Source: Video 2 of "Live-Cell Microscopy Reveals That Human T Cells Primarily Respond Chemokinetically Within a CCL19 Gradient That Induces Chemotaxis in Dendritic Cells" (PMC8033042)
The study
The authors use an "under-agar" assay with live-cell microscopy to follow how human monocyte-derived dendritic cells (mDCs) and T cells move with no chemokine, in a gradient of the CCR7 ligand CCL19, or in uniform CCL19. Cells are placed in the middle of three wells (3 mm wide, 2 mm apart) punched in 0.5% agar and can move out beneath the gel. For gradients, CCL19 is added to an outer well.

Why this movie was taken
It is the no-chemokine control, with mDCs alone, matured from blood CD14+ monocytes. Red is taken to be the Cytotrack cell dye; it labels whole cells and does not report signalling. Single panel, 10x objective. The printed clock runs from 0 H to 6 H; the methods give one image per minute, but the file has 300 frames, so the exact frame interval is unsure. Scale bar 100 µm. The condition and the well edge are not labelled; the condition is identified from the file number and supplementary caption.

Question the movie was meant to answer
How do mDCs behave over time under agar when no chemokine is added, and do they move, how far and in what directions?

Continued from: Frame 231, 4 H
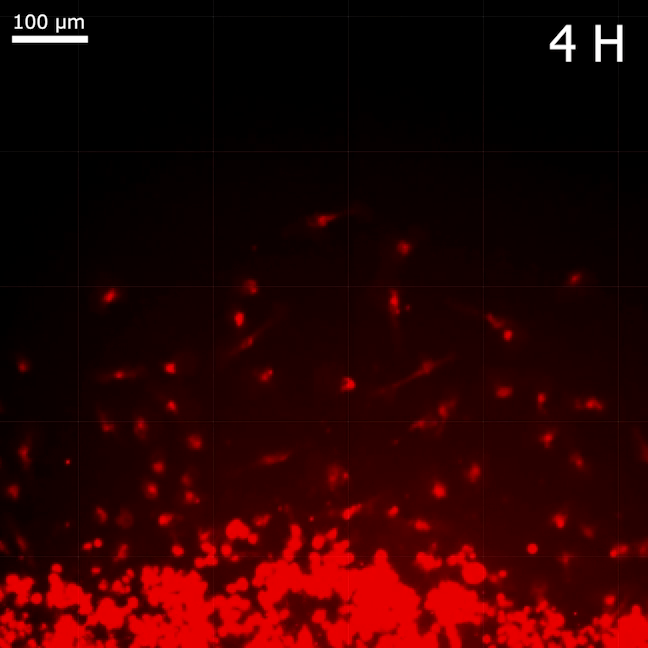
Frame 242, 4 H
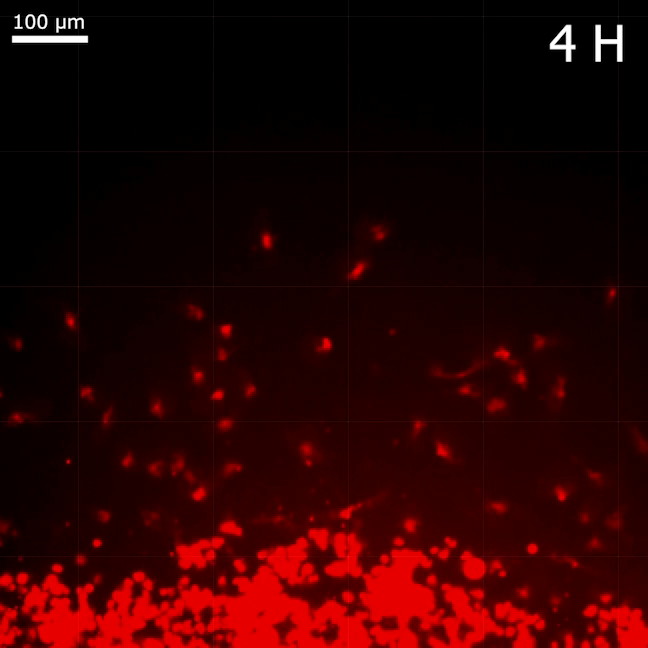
The dendritic cells release their stretched shapes and set off again, and the lead changes hands as the front-runners move mostly sideways. The leader gathers itself into a compact body and crawls about 75 µm along the front and 30 µm back, roughly 6 µm/min if frames are even. A neighbour gains only about 15 µm, yet becomes the farthest, so the farthest reach slips back slightly. Behind them headings are mixed: of 33 cells that could be followed, 17 gain more than 10 µm outward and 11 lose as much. A cell nearer the mass first shortens almost in place, then moves about 45 µm; probably myosin freed the anchored rear before travel resumed.

A central crawler climbs about 55 µm while its front splits into two lobes, then draws together toward one side, as if competing actin fronts were resolved. Two neighbours about 50 µm apart both head toward the centre, but one gains about 40 µm outward while the other falls back about 35 µm, again without shared guidance.

An edge cell holds a long outward process without following it, so probing need not lead to departure. Behind, a dense clump loosens into smaller groups while the rounded aggregate beside it barely shifts.

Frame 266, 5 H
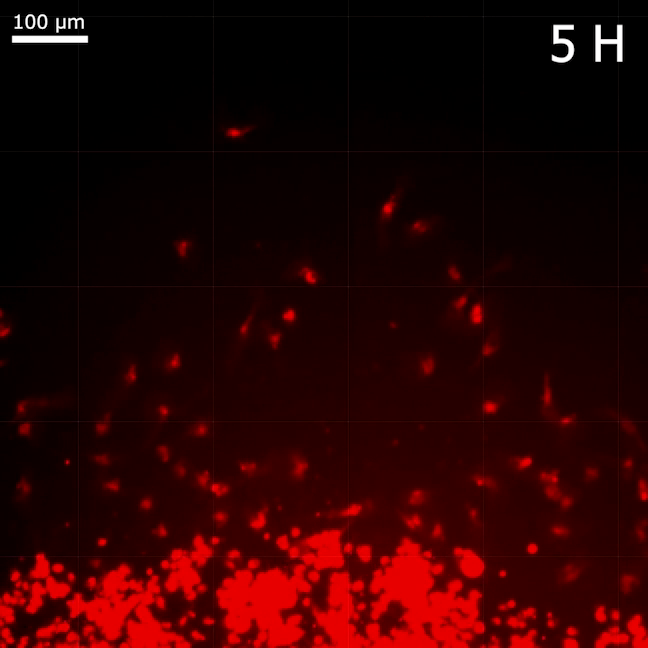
The dendritic cells push their farthest reach outward again, still without CCL19, to some 80 µm beyond any earlier cell in view. One front-runner climbs about 145 µm and 45 µm sideways, roughly 5 µm/min if frames are even, slowing midway and then running on with a thin tail, probably from a stable actin front and a late-releasing rear. Rare persistent runs, not group advance, can therefore extend the edge.

Its neighbours differ. One gains about 50 µm outward, then gives most of it back, while the cell behind climbs 80 µm, overtakes it and stretches. Another slips sideways before advancing. At the side, several climb up to about 100 µm, mostly early, then slow in a loose group, while one near them retreats steadily about 100 µm. Outward gains outnumber losses about two to one, so a weak bias remains possible.

The edge cell still does not follow its long process, which shortens late. Behind, a compact clump loosens into separate round cells, while the rounded aggregate stays put.

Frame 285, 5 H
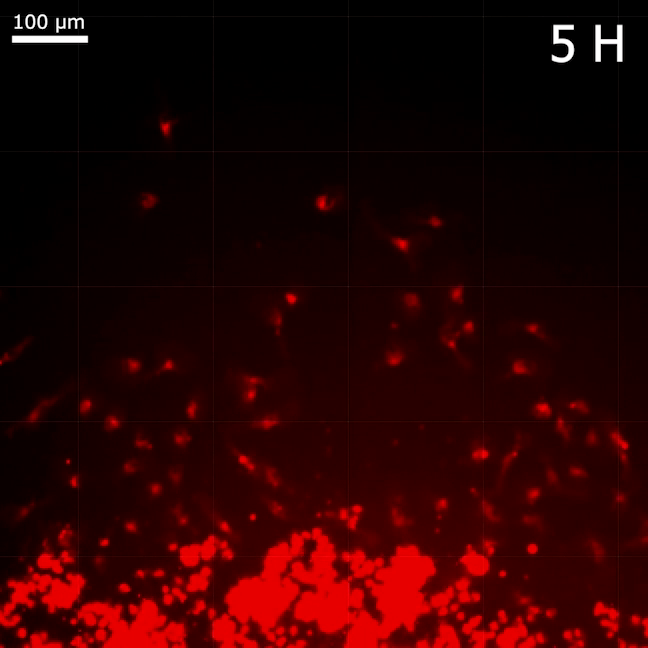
The dendritic cells keep moving without CCL19, but the farthest one stops extending its lead. It climbs about 25 µm, then curves along the front and slips back, netting about 90 µm sideways and almost nothing outward. Its earlier long run was therefore temporary persistence. Behind it, one cell climbs steadily about 95 µm, roughly 4 µm/min if frames are even. Another first stretches almost in place, then gains about 60 µm as it becomes compact, probably as its rear releases and contracts forward.

To one side, two cells pass closely; one ends about 65 µm farther out and the other about 95 µm farther back. Identities could swap there, but the opposing directions weaken last interval's hint of a shared outward bias. Nearer the mass, a retreating cell and an obliquely climbing one meet and stay close, so contact need not trigger separation.

The edge cell's long process becomes beaded and disappears, probably by retraction or fragmentation. Behind, central clumps merge around a gap while the rounded aggregate stays put.

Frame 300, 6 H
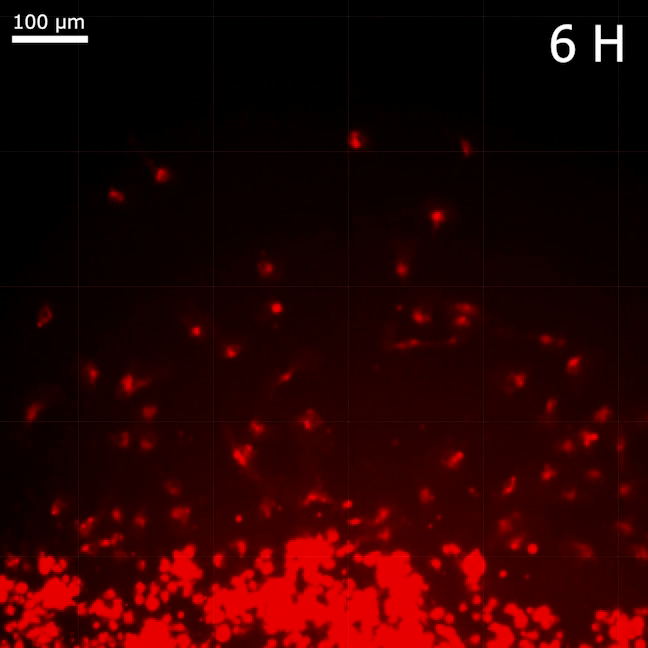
The dendritic cells end the six hours still motile without CCL19, and the lead changes hands once more. The leader stretches, then falls back about 65 µm, trailing a thin process on its outward side, probably a failed front or an adhesion slow to let go. Two others climb about 80 and 100 µm, one after an initial stall, at roughly 5 to 6 µm/min if frames are even, yet the farthest reach slips about 20 µm.

Nearer the mass, one close pair separates to about 75 µm while another converges into contact, so meeting has no fixed outcome. One cell stretches to nearly 100 µm parallel to the front. Central clumps rearrange, while the rounded aggregate stays put.

The farthest cells now stand some 500 µm from the mass, an average outward gain near 1.5 µm/min, well below crawling speed. Repeated turning fits persistent random motility fed from a crowded source. Of 41 cells that could be followed in this interval, 18 gain more than 10 µm outward and 11 lose as much, a small outward excess that may come from the source's geometry or from a weak bias.

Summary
Mature dendritic cells move by an intrinsic motor that runs without added CCL19. Probably actin pushes the front and myosin frees the rear, while the gel supplies confinement. At 0 H nearly all cells sit crowded in the loaded mass, with empty space ahead, and single cells start leaving within the first hour. During the 1 H label the scatter grows to a few dozen crawlers, the farthest about 250 µm out by its end. Averaged over six minutes, cells crawl near 3 µm/min, with runs of 4 to 7 µm/min, and they stall, turn and retreat. A heading is largely forgotten within 15 to 20 minutes. The farthest cells stand about 350 µm from the mass's central edge as 3 H begins, 430 µm at 4 H and 455 µm at 5 H; they peak near 565 µm and end near 520 µm at 6 H, while new crawlers fill the space behind. Cells often stretch, release and re-polarise. Meanwhile the mass keeps merging into clumps and loosening again, supplying crawlers without emptying. Neighbours moving oppositely, and rounded cells staying still, show active crawling rather than flow.

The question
Without added chemokine, mature dendritic cells move throughout the six hours. The farthest reach about 565 µm from the mass, while many stay near it or inside it. Sideways movement averages out to zero, but tracked cells gain about 0.6 µm/min outward, roughly a fifth of their speed. Escape from a one-sided source would give some of this; a weak outward bias from crowding or cell-made signals may give the rest. It is uneven in time: about 2 H 15 hardly any cell retreats, whereas about 3 H 30 more fall back than advance. In the companion movies, which start with cells already farther out, crawling is only slightly faster, 3 to 4 µm/min. Outward velocity is higher, though: about 1 to 2.7 µm/min in uniform CCL19 and 1.6 to 3.2 in the gradient, with many more cells outside. CCL19 therefore appears to change departure and direction more than speed, if loading was comparable. The clock changes hour about every 50 frames, which supports 1.2 minutes per frame. Overlap near the mass and cells crossing the field edge still limit tracking.

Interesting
Some cells stretch to 100 to 150 µm with the body nearly fixed, as in the 3 H and 4 H frames, then shorten or re-polarise. Probably an end stays anchored while contraction lags; I am confident of the stretching, but less of the cause. At least one such cell leaves a fixed fragment where its trailing end had been, which fits a sticky rear. Imaging actin, myosin II and adhesion sites, with myosin or integrin inhibition, would test it.

The mass behaves as a reversibly cohesive material: clumps round up, merge, then loosen into single cells. Adhesion competing with motility could control how many leave. I am moderately sure, because saturation hides boundaries. Unsaturated nuclear imaging, adhesion blocking and dispersed loading at several densities would help.

A small rounded cell near the mass holds its place, within about 10 µm, from about 2 H to 6 H while others crawl past. It could be dead, poorly confined, immature or paused. Its stillness is clear; its state is unknown. A viability dye, maturation markers such as CCR7 and CD83, and a check of its depth under the gel would distinguish these.

